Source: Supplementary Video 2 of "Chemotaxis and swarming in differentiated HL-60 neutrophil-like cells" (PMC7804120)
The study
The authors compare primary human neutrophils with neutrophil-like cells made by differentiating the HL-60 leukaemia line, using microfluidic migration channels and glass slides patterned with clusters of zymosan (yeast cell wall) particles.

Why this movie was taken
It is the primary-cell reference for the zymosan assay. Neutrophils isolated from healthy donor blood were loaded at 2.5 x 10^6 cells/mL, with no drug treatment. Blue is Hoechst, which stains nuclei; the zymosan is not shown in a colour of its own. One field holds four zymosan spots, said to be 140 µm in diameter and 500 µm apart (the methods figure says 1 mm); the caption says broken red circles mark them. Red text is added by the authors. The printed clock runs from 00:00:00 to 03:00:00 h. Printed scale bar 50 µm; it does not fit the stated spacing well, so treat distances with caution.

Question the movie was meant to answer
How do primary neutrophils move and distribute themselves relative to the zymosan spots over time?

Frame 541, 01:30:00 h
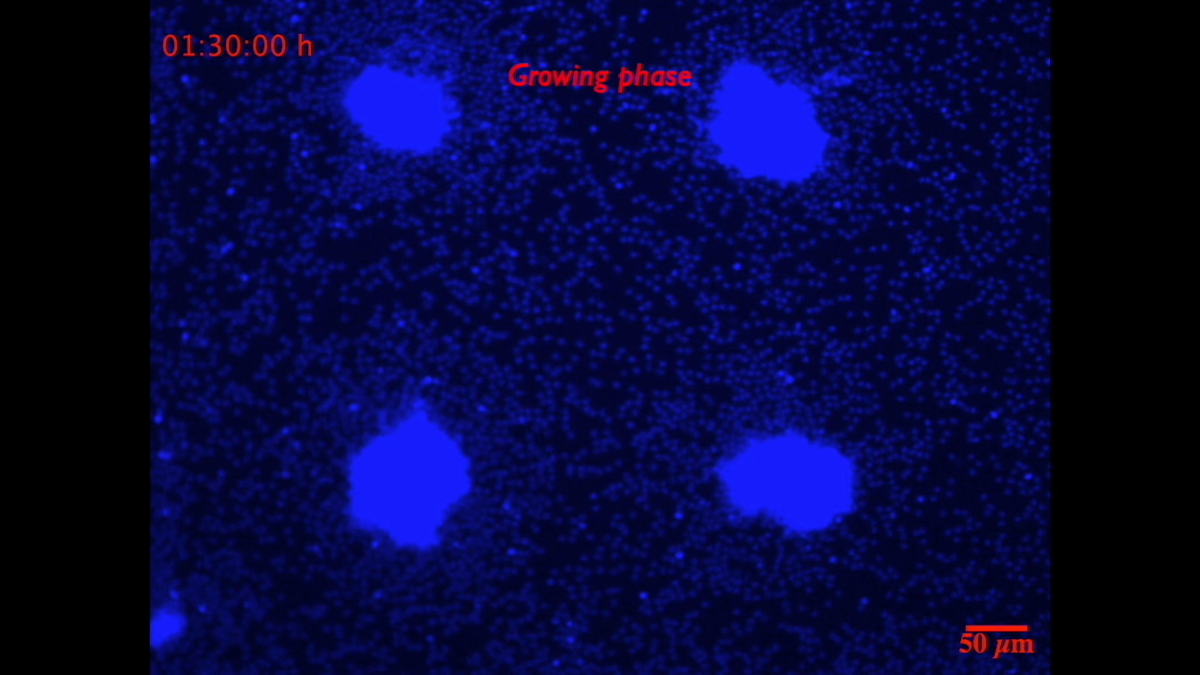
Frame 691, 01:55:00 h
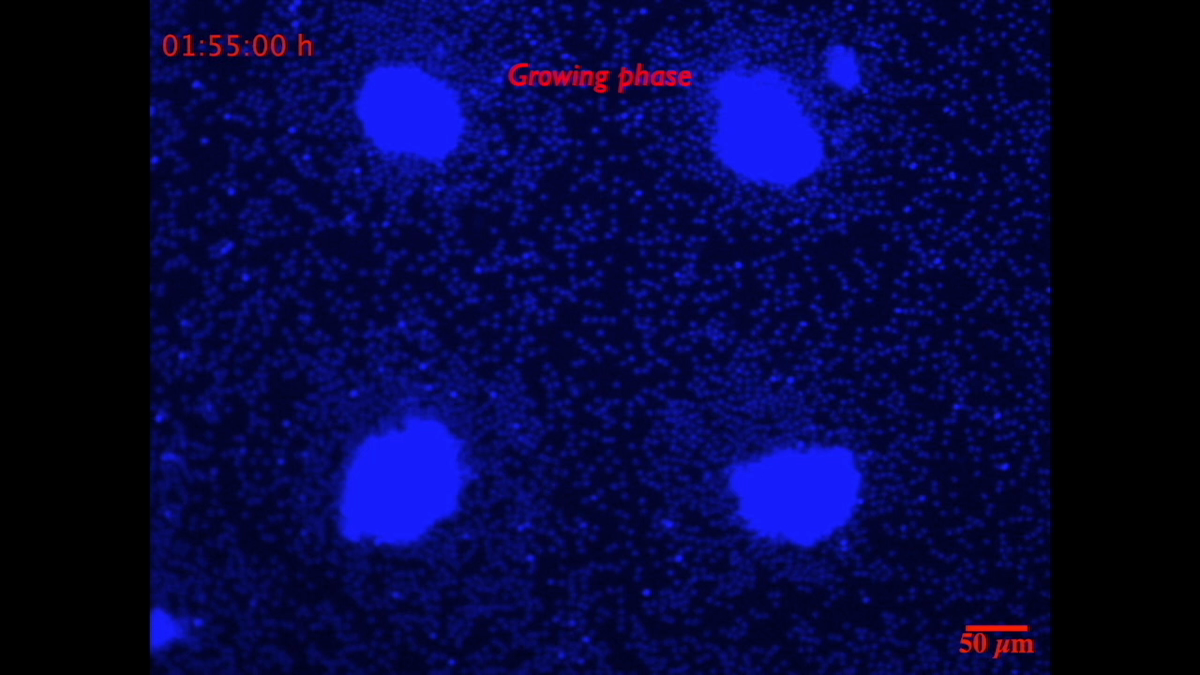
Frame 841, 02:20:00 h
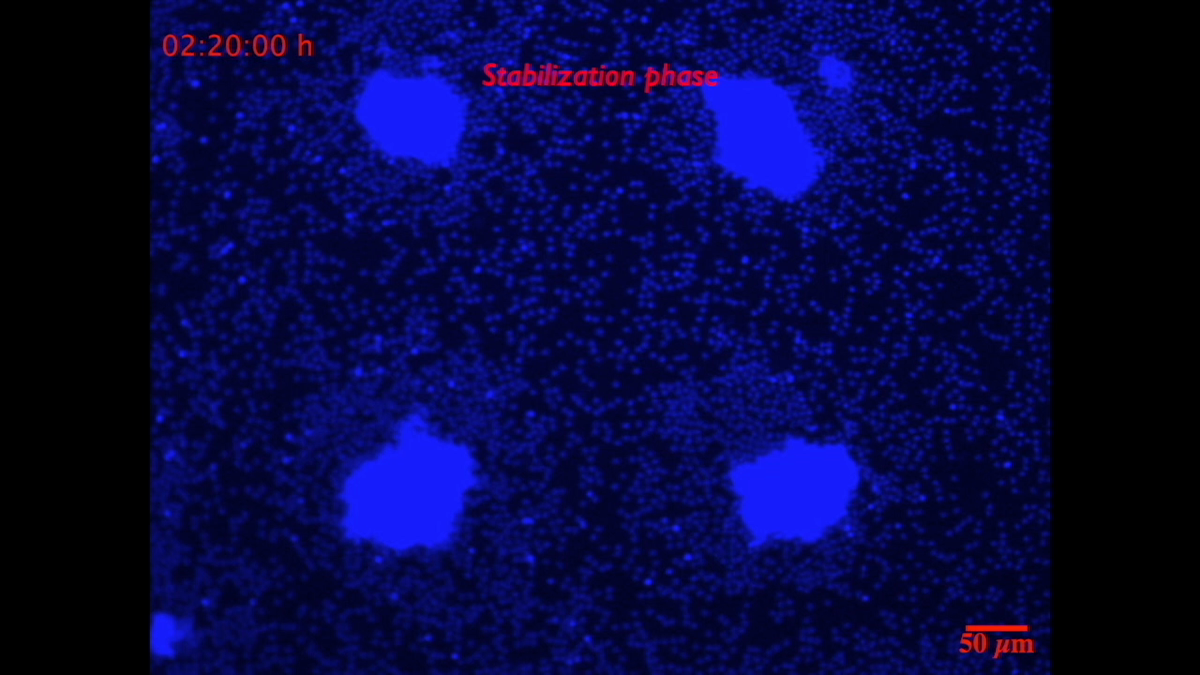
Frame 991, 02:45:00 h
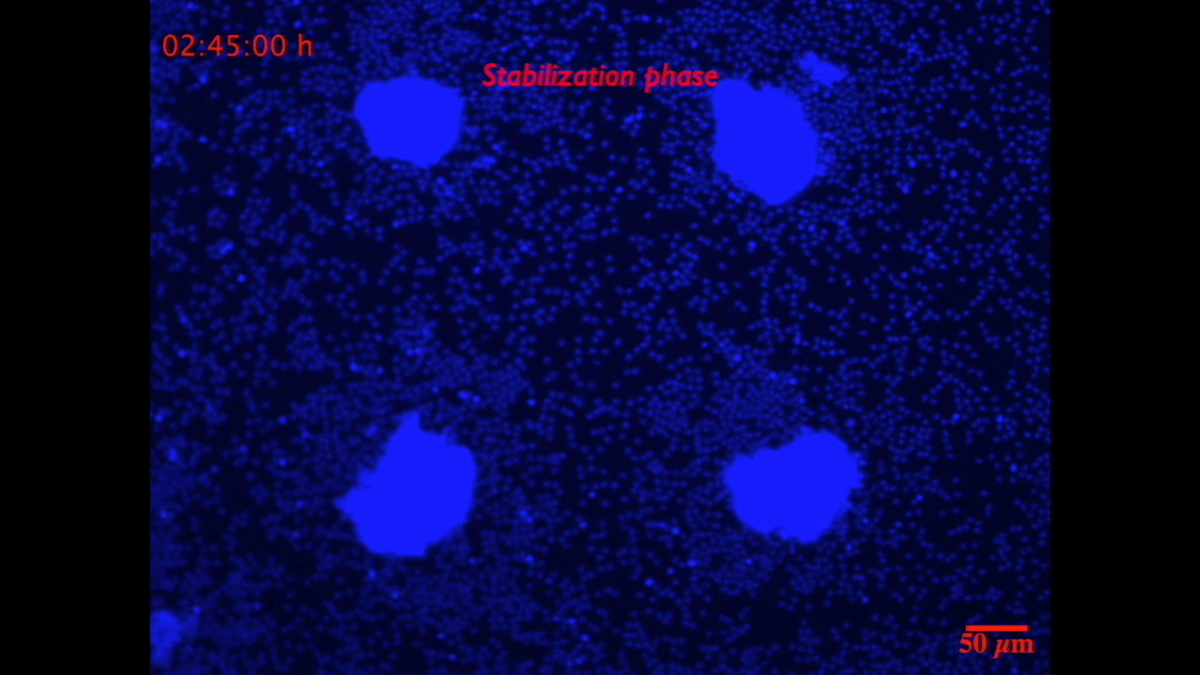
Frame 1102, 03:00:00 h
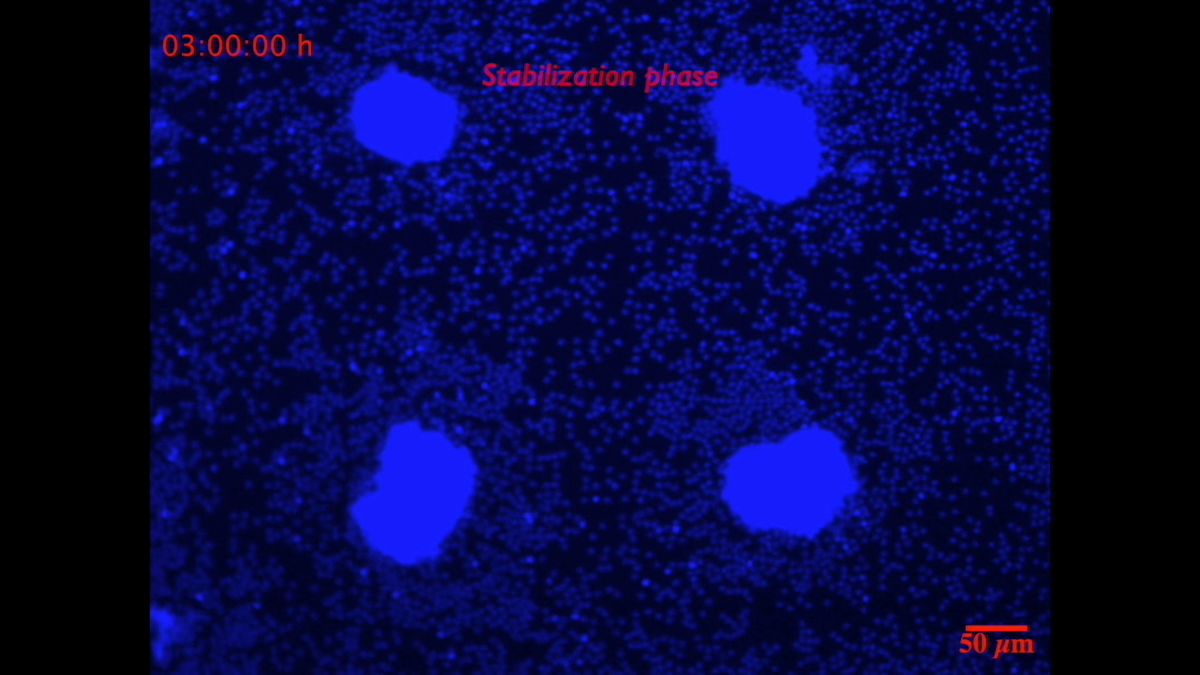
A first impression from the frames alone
The late satellite sits inside the original target outline, on ground its parent swarm has vacated. Seen: carrying the early circle forward by eye, the parent swarm moves off-centre, by about two-thirds of the circle's radius by 3:00, and overhangs the circle on the side facing the array interior. The satellite appears on the opposite, vacated side, well within the circle. It stays near that place from about 1:40 to the end while the parent keeps reshaping. The notes treated it as a fragment, a dying-cell focus or displaced zymosan, and thought a fixed stray particle unlikely. A fixed patch of the original zymosan, exposed when the parent moved off, accounts for both the late timing and the stable position. Inference: neutrophils left on, or newly reaching, the exposed zymosan hold or rebuild a local focus. If so, the parent has partly left its stimulus and is held together by cell-cell cohesion or carried zymosan. I know of no description of this, but have not searched.

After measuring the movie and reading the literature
Small neutrophil cluster forms where swarm moved off
In one movie, 2 of 4 neutrophil swarms slid well off their yeast-particle targets, and beside 1 of those 2 a small separate cluster gathered on the uncovered ground; what holds that cluster there was not tested.

What the cause needs, labelled zymosan and a death dye, is absent, so the cause stays open. What is seen is firmer. Neutrophils pile onto the upper-right zymosan spot as a ring at 0:15 and a solid swarm by 0:20. The swarm later slides off, and a small cluster gathers on the ground it left.

The movie holds 37 images, five minutes apart. From 0:50 background nuclei register within about two pixels; at 0:20-0:30 they do not register, but the four swarms move in different directions, which a stage shift would not give. The upper-right swarm ends 52 px from the target centre, 0.66 of the drawn radius, with about a third of it outside the circle. The drawn circle exceeds the cells' early ring, which ends near 54 px. Of that smaller footprint the swarm finally covers about 40%, and the satellite lies inside it, 33-48 px from the centre. Two of four swarms uncover more than a third of their footprint; one of those two has a lasting satellite.

The site was covered at 0:40 and fell near single-layer brightness at 0:50-1:10. A loose patch appeared at 1:15-1:30, a bridge to the parent at 1:35, and a separate cluster at 1:40. This favours gathering over a piece simply left behind, but the bridge keeps shedding possible. The satellite's steps do not follow the parent; it drifts about its own radius by the end.

Several results speak against exposed zymosan as the cause. A chance position at the same gap falls inside the footprint 13-22% of the time, so position alone is weak. The upper-left swarm exposes similar ground with only small intermittent patches. The extra crowding on exposed ground ranges from 1 to 26%, is nearly absent in some periods, and could be cells trailing the swarm. Another late patch lies off the target. In dHL-60 movies, aggregates also arise away from spots. In the one comparable movie, S4, a swarm sits up to 28 px off-centre without a proven lasting satellite.

I put a zymosan remnant at 35%, a shed fragment at 30% and a dying-cell or attractant focus at 25%. The paper reports stable size and plots area; neither event appears in the text or figures I read. PMC10777075 describes drug-induced regathering at a pattern, not this sequence. This is one satellite in one movie.

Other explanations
1) Fragment or tail shed by the parent, about 30%. For: bridge at 1:35, contact at 1:45, further patches on the trailing side at 1:50-2:05 and 3:00. Against: a separate loose patch precedes the bridge, and the steps do not follow the parent.
2) Dying cells or a self-made attractant focus without zymosan, about 25%. For: late regathering after cell death is described (PMC10777075); small aggregates form or wander off target in S6 and S8. Against: no direct evidence here; those movies are dHL-60 and S8 is drug treated.
3) Stray or displaced particle clump, about 8%. For: an off-target aggregate at lower left moves about 40 px in the first hour and then stays. Against: no clump is seen at this site when it opens.
4) Drift, saturation or the generous circle, about 2%. Against: registration, threshold sweep and the smaller outline. Saturation still hides the inside of the parent.

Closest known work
Nearest opened: PMC10777075 (passages). On patterned bacterial targets, cell death under CK-666 is followed by secondary waves of intact cells. Same: late regathering at a pattern. Different: drug-induced, same cluster, no displaced parent. What is left as new: a swarm moving off its pattern (2 of 4) and a separate focus on the exposed part (1 of 2).
PMC9038224 (review, passages): cells leave clusters and re-route to others in infected mouse tissue; individual cells, no uncovered target.
PMC8152805 (passages): human leukocytes on patterned targets; nothing matching in the passages returned.
PMC11705959 (opened, no match to my words): human swarms on patterned fungi; not read in full.
PMC8298094 and PMC7372224 (openings only): early swarm seeding and cluster signalling.
Five searches of open titles and abstracts found no match; a description inside a full text or closed paper is possible.

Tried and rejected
Stage drift: rejected from 0:50 by registration and made unlikely earlier by differing swarm directions. The first drift script failed and the windowed one was noisy early; a check replaced both. The UL circle fit was spoiled by red text, so its 0:20 swarm centroid was used. The drawn circle as target edge was replaced by the cells' own 54 px ring, itself an estimate of where zymosan lies. A cluster simply left in place since the start is disfavoured by the brightness dip, but cells are not tracked through it. S4's upper-left centroid is unreliable because the threshold joined crowded surroundings. Micrometres were not used: the printed bar (about 62 px) conflicts with the stated spacing.

